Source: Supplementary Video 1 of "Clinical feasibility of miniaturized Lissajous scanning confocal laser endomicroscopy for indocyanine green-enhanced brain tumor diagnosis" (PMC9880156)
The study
The authors test a handheld confocal laser endomicroscope (4 mm probe, Lissajous scanning) on cultured glioma cells, mouse brains carrying implanted gliomas and resected human brain tumours, comparing its images with H&E histology.

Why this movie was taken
It is a real-time examination of brain tissue from a BALB/c nude mouse that had received 100,000 patient-derived glioma stem-like cells (CSC2) in the brain. About six weeks later the brain was removed, cut and incubated with indocyanine green (ICG); the probe touches the tissue ex vivo. Single greyscale channel: brightness is near-infrared ICG fluorescence (785 nm excitation, 800-860 nm emission). ICG is a general dye, not a tumour-specific label. The stated field is 300 x 300 µm, within 100 µm of the surface, at up to 10 frames per second; many file frames are repeats. No clock or scale bar is visible in the frames supplied. Whether and how the probe was moved during filming is not stated.

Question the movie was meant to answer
What cell and tissue features can be seen in the implanted brain, and how are they arranged across the areas imaged?

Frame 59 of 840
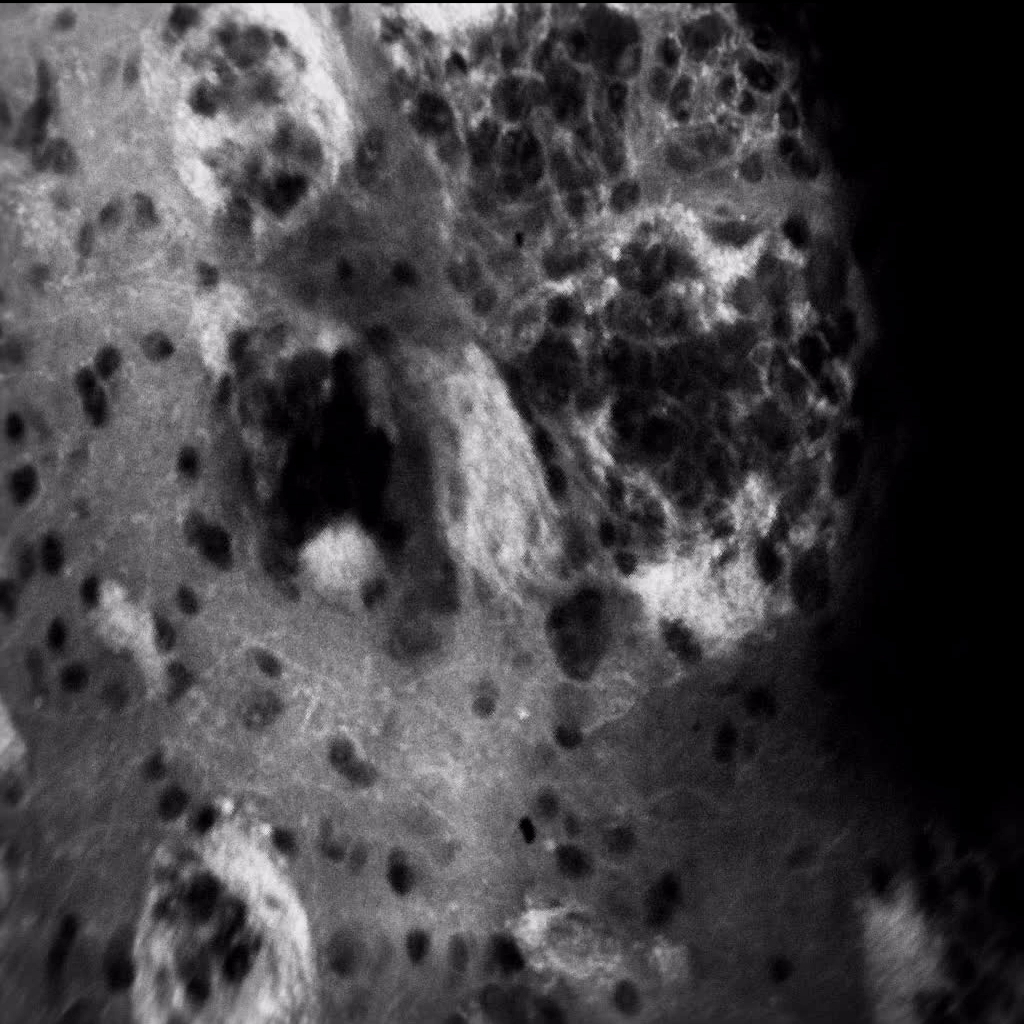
This is brain tissue carrying a human glioma graft. Nude mice lack the T cells that would reject it, so the implanted stem-like cells had about six weeks to grow. In other work, grafted glioma stem cells invade along axon bundles and vessels (PMC6503361, PMC7017006). The excised tissue has no circulation, so ICG reached it by soaking in. In a mouse glioma, ICG stained cytoplasm around dark nuclei (PMC13597325), so it reports binding and access rather than tumour identity. The movie tests whether that contrast reveals cell density and architecture.

Here two tissue patterns meet. Scattered dark bodies, roughly 7-10 µm across if the frame spans the stated field, sit in evenly stained, finely fibrous matrix; these are probably nuclei or somata of neurons and glia in neuropil. Beside it, near the tissue margin or loss of probe contact, crowded rounded cells of varied size replace the neuropil, separated by thin, bright rims and patches. This is probably a tumour nest, though cell origin is unproven.

Bright, streaked bundles are probably myelinated axon fascicles, as in striatum. Two bright ovals enclose clustered dark cells, which could be infiltrating glioma, resident glia or perivascular cells. A ragged dark patch beside the streaked bundle has rounded cells along its edge but none resolved in its centre; it could be weakly stained packed cells out of focus, an emptied vessel or a cutting tear.

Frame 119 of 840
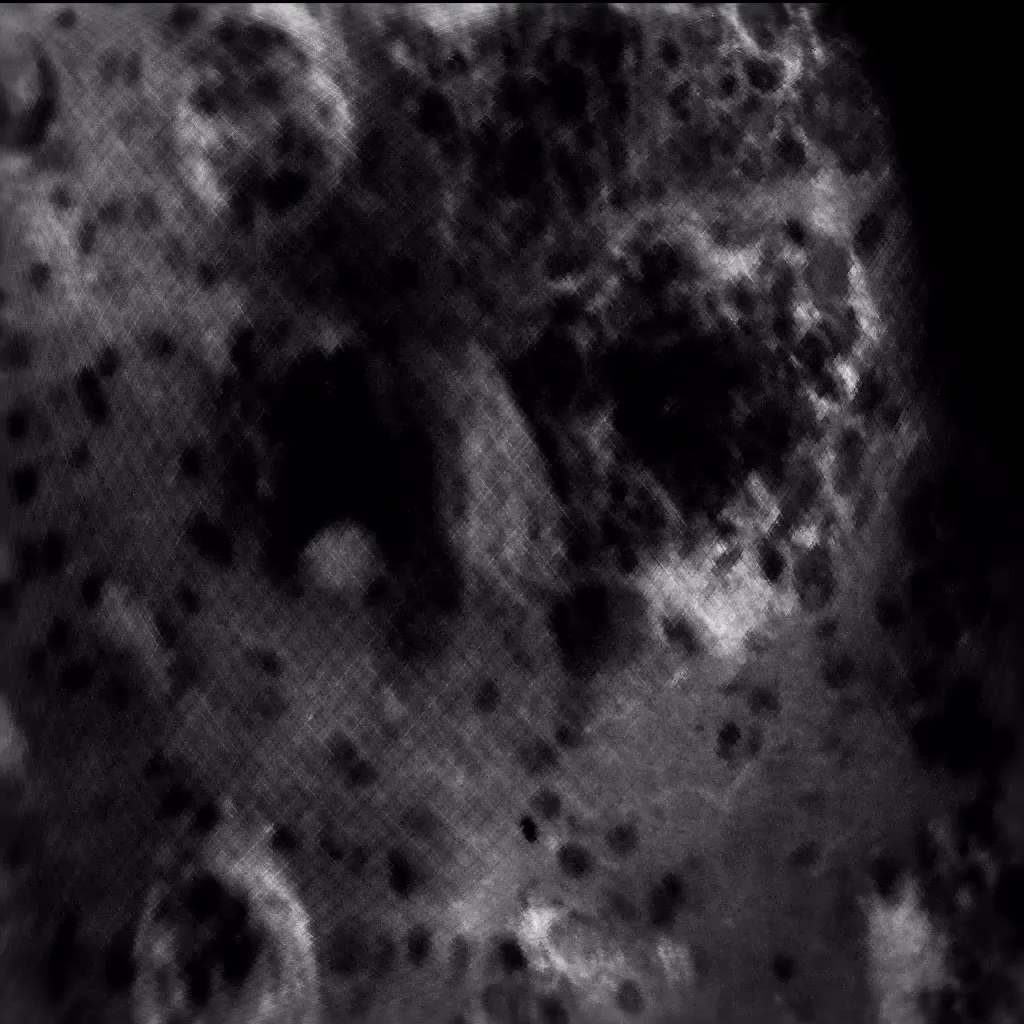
The tissue itself does not visibly change until the end of this interval, when the optical section or probe contact shifts. Cells and bundles keep their relative positions while the neuropil and fascicles away from the margin dim and the margin side brightens. Excised tissue would hardly lose and gain bound ICG in such opposite directions so abruptly, so this is probably not dye uptake or cell death.

The shift does reveal more architecture. Grey matrix now borders the outer flank of the crowded nest, and scattered dark cell bodies continue beyond the former dark edge. That edge was therefore at least partly a limit of contact or focus, and the nest probably lies within brain parenchyma rather than at its cut border. The nest's core goes dark while its outer rims brighten, which fits an uneven surface and is not evidence of necrosis. Both ovals keep bright walls around dark cells, consistent with cells lying within or displacing axon bundles, though their identity remains unproven.

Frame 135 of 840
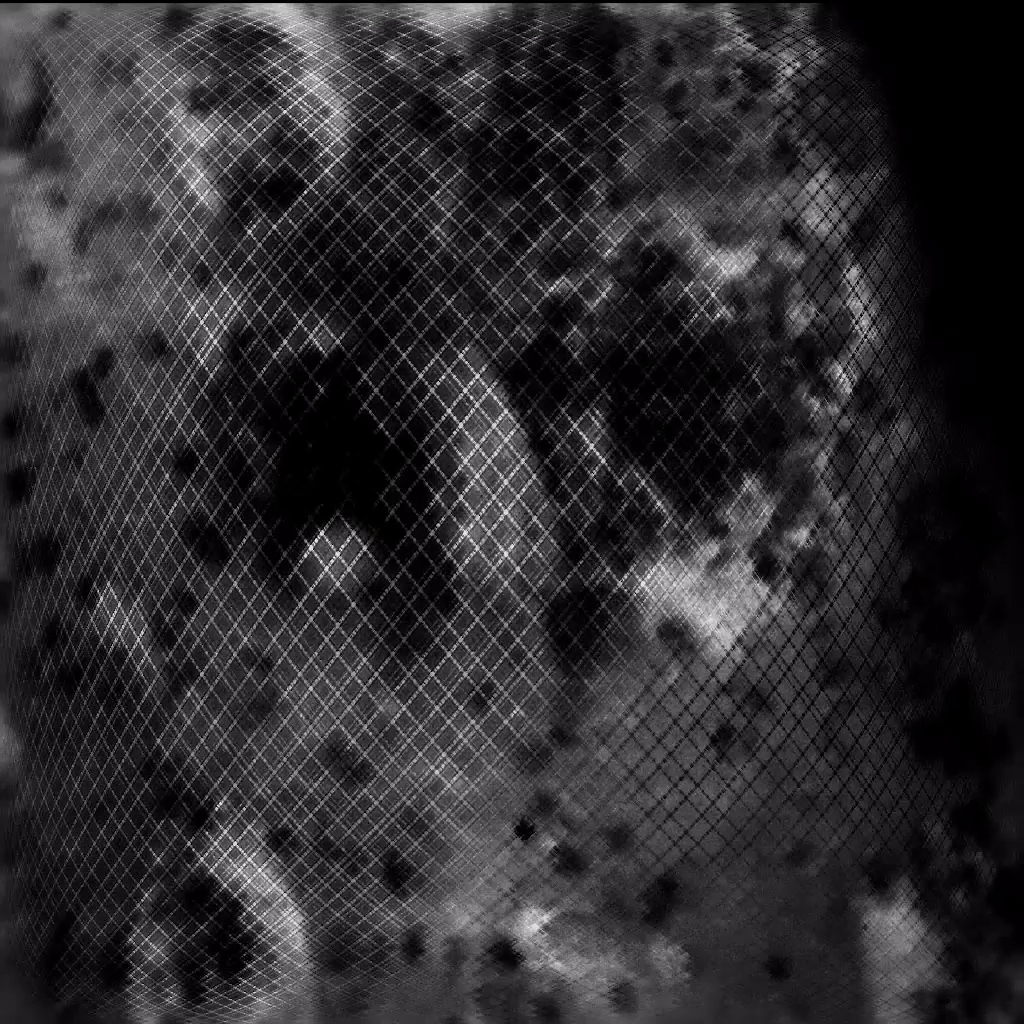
The tissue stays structurally stable: nest cells, neuropil cell bodies and axon bundles keep their arrangement until the last moment. In this steady stretch, fine bright strands cross the neuropil beside the nest, probably neurites or small vessel walls. In the nest's rim, larger oval profiles with grey interiors sit among nearly black ones. The grey cells may admit or bind more ICG, or be cut at another depth, so the difference alone cannot separate tumour from host cells.

At the end, the lattice mixes scan lines from two moments, so it is not fibrous tissue. Its lines are brighter over the neuropil and bundles but darker beside the outer nest, the reverse of the earlier shift. This swing back strengthens the view that contact or focus changed, rather than tissue losing dye; cell edges soften too, so no cellular swelling or death can be inferred.

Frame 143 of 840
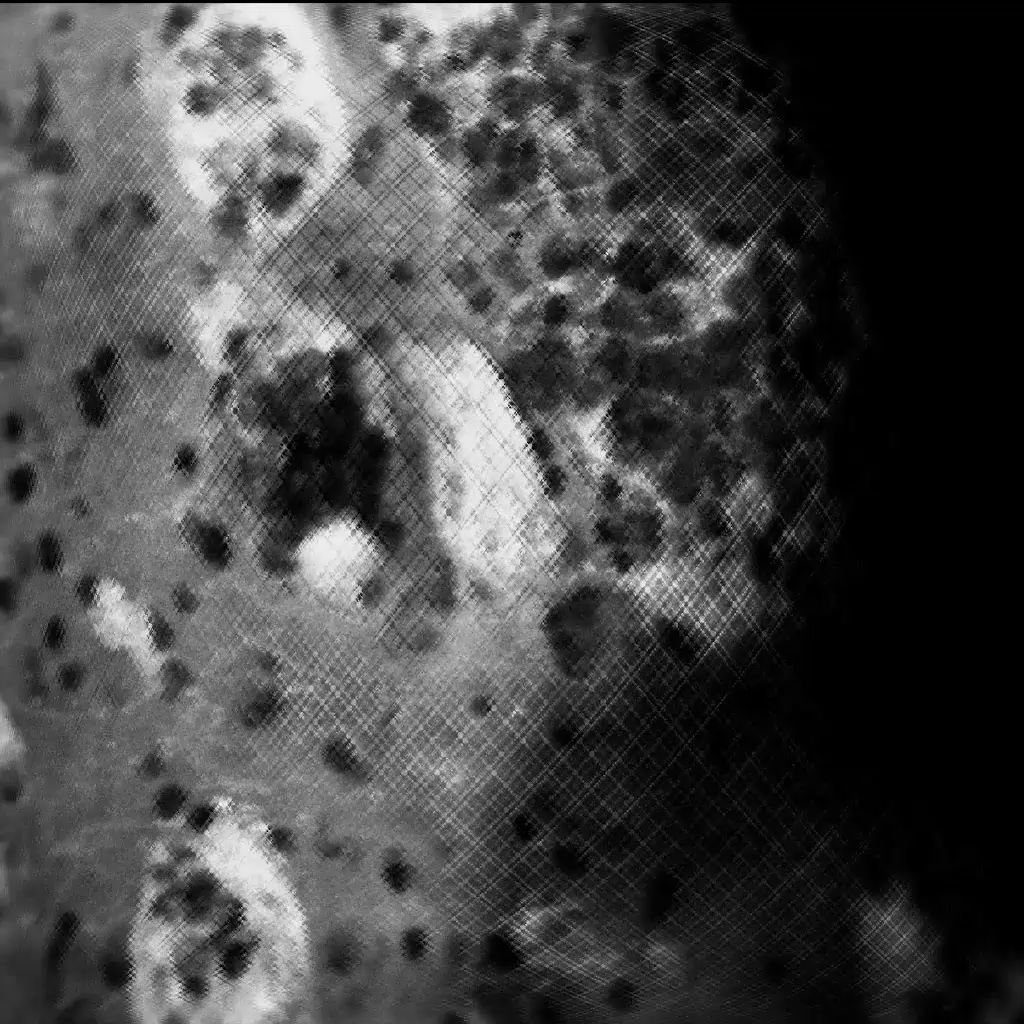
The brain tissue holds its architecture while the optical plane or probe contact finishes swinging back, so the neuropil and axon bundles brighten and the parenchyma on the nest's outer flank fades again. Cell bodies stay in register throughout, and repeated reversal without cell movement argues against dye uptake or loss.

The nest's dark core now resolves into closely packed rounded cells with grey interiors and thin bright borders. That supports a solid cellular nest rather than a necrotic or empty centre, although viability and tumour origin remain untested. Its inner edge is irregular, with cell groups abutting a bright bundle and neuropil, which would fit infiltrating glioma.

The ragged dark patch beside the streaked bundle also gains faint internal borders, outlining rounded bodies that touch one another. It is therefore probably a compact cell cluster with weak ICG signal, not a vessel lumen or a cutting tear. Within both ovals, separate dark cells sit in bright matrix, probably between myelinated axons.

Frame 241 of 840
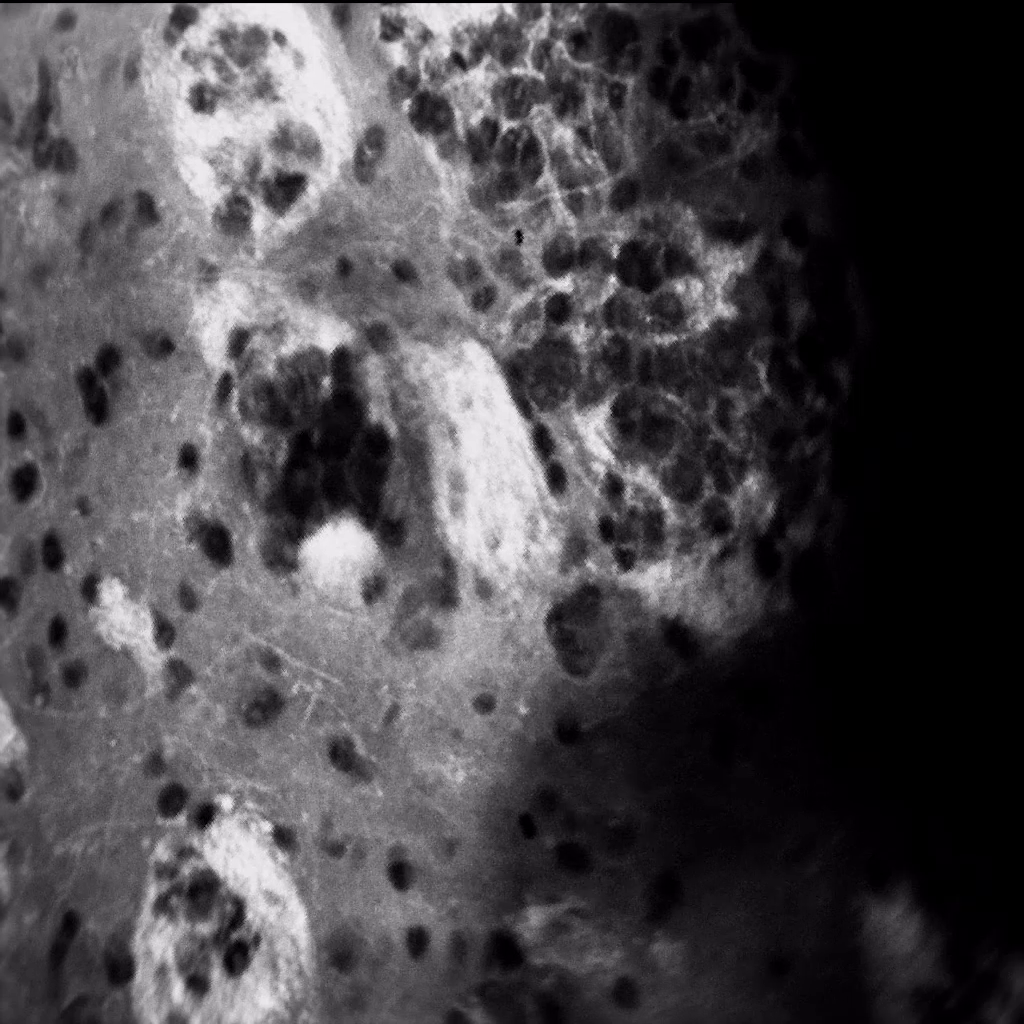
The tissue stays still, and a steadier optical section now resolves its cells. The compact cluster beside the streaked bundle holds tightly packed rounded to polygonal cells with faint rims right through its dark centre, with no open space among them. Their darkness probably reflects low ICG binding or access, or depth, and does not show necrosis.

In the large nest, bright borders outline cells from roughly 9 to 20 µm across, some with darker internal bodies that may be nuclei. This crowding and size variation fit glioma, although ICG cannot prove human origin. Thin strands crossing between nest cells could be trapped axons, cell processes or small vessel walls.

Dark cells line the flank of the streaked axon bundle next to the nest. That would fit tumour cells spreading along white matter, but resident oligodendrocytes also line up there, and no cell migrates during this interval.

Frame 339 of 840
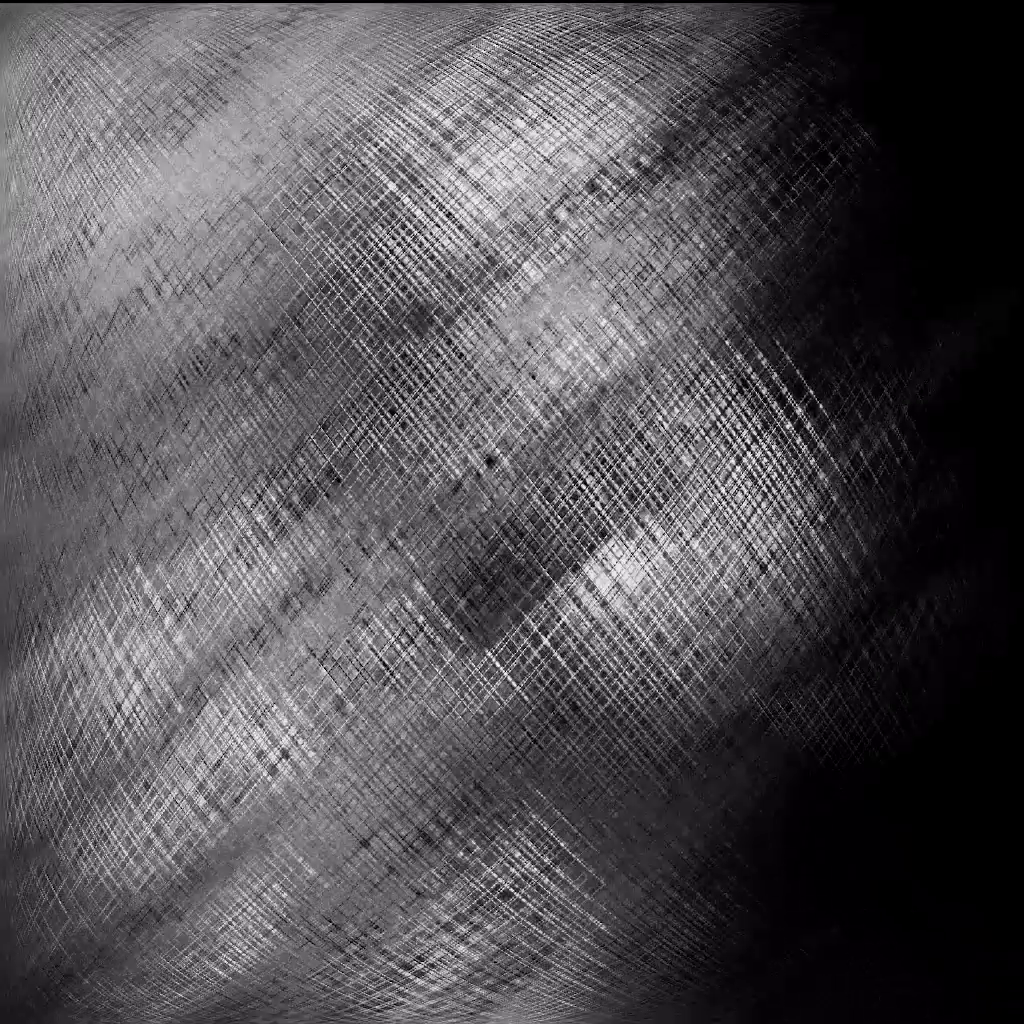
The tissue first holds still, then begins to move relative to the probe, so the change is mechanical rather than a cellular response. For most of the interval, nest cells, the compact cluster and the axon bundles keep their positions and ICG contrast, with no visible cell migration, swelling or marked bleaching. Fine nest borders then smear while the broad, strongly stained bundles and the dark cluster remain recognisable. By the end, diagonal streaks and mixed scan lines hide individual cells. Excised brain has no pulse or muscle to drive such a shift; the probe or specimen was probably moved, perhaps to survey another area.

The larger architecture survives the blur: the dark cluster, its bright cap, the streaked bundle and the lower cell-filled oval are all carried together toward the dark margin by about 85 µm. Their shared displacement and kept spacing show rigid tissue movement, not cells dispersing. The nest, which lay beyond the bundle, has been pushed into the unlit margin. The dark margin stays roughly in place while the tissue shifts, strengthening the view that it is largely a limit of contact or optics rather than the nest's boundary.

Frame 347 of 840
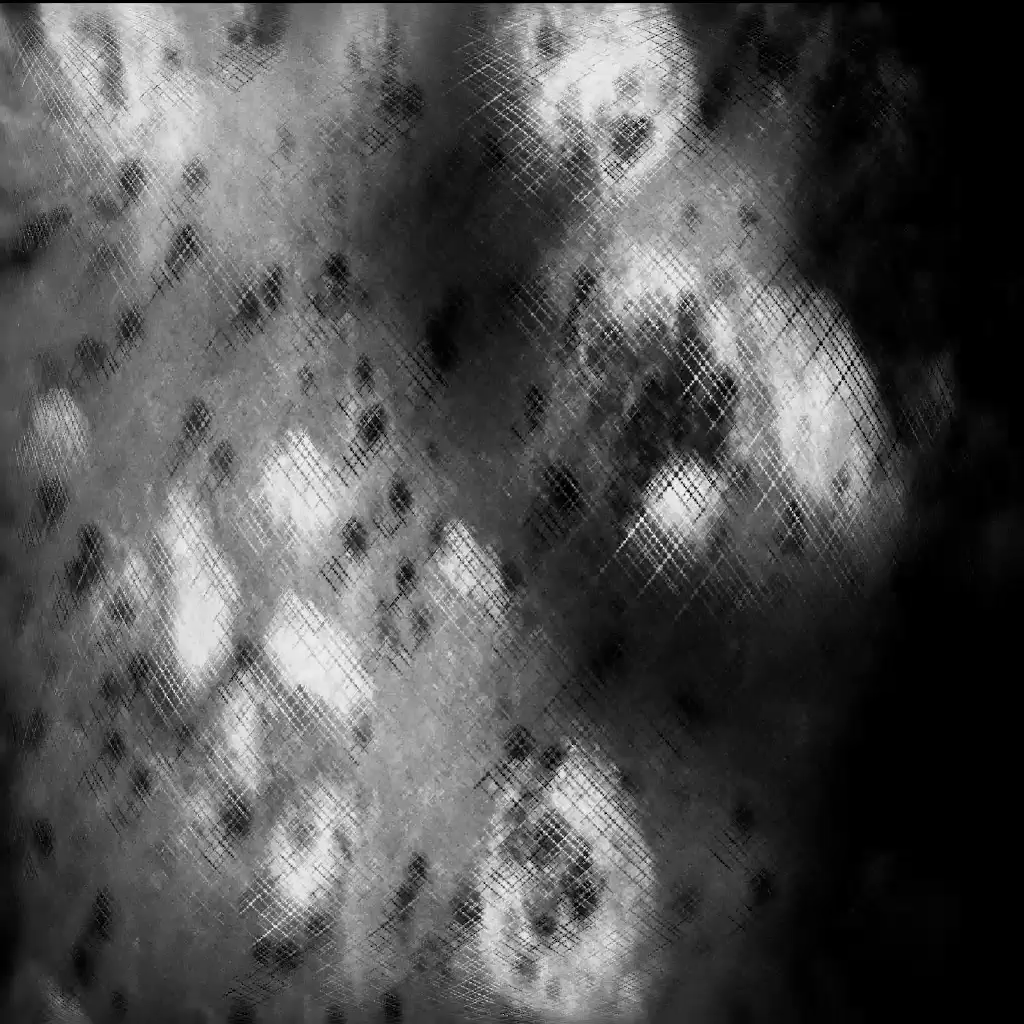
The tissue settles against the probe and its architecture returns: diffuse patches sharpen in place, while dark cell bodies emerge between them. The compact dark cluster, its bright cap, the streaked bundle and the two cell-filled ovals are all recognisable, displaced about 100 µm from their first position. This is the same tissue slid along, so the uneven packing seen before is a property of the brain and not of one optical section. The rim-outlined nest now lies under the dark margin and cannot be judged.

The move brings fresh parenchyma into view. Several compact ovals, roughly 20-40 µm long, sit in grey neuropil, much like striatal white-matter bundles cut across or obliquely; lipid-rich myelin would probably bind ICG strongly. The scattered dark bodies, about 7-10 µm across, are spaced like neurons and glia in largely preserved grey matter.

Cells are unevenly distributed among the bundles. The small ovals look nearly uniform, whereas the large lower oval encloses many dark cells and the compact cluster lies between bright bundles. Patchy glioma invasion along white matter would fit, but oligodendrocytes, vessels and section angle remain alternatives.

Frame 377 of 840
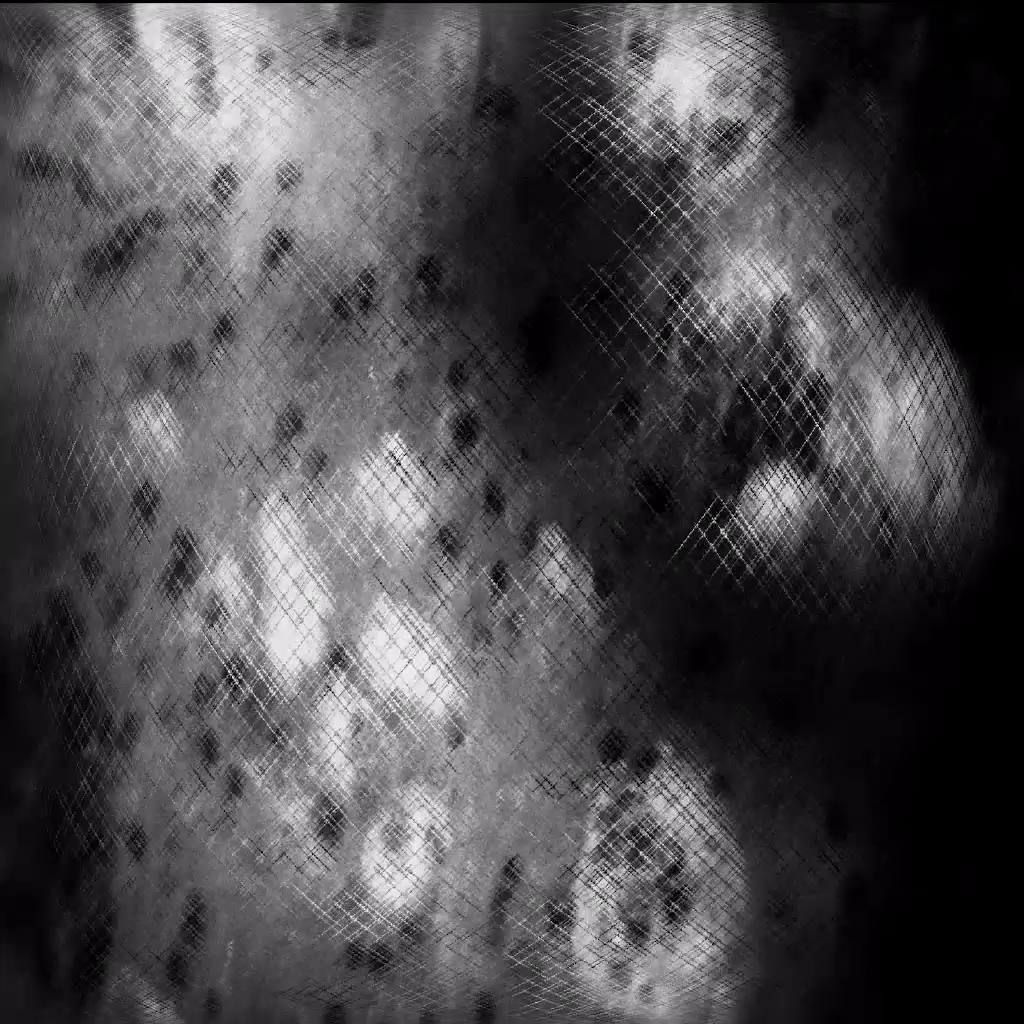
The tissue first sits still against the probe, resolving its cell arrangement, then slides as one piece. In the still phase, the compact cluster beside the streaked bundle shows closely packed, rounded to polygonal cells about 9-12 µm across, separated by thin rims. A few have grey interiors, perhaps cut through differently stained nuclei or cytoplasm. Similar dark cells crowd the core of the large oval but are sparse in the small fascicles and spaced apart in neuropil. Such focal crowding would fit glioma growing between or within axon bundles; perivascular or glial clusters remain possible.

Dim crowded cells lie beyond the bundle, toward the margin, where the original nest should now be. A further streaked bundle enters at the opposite side, with dark cells lying within it.

Detail then smears, and neuropil, bundles and clusters shift together by roughly 25-30 µm, keeping their spacing. That is probe or specimen movement, not cell migration.

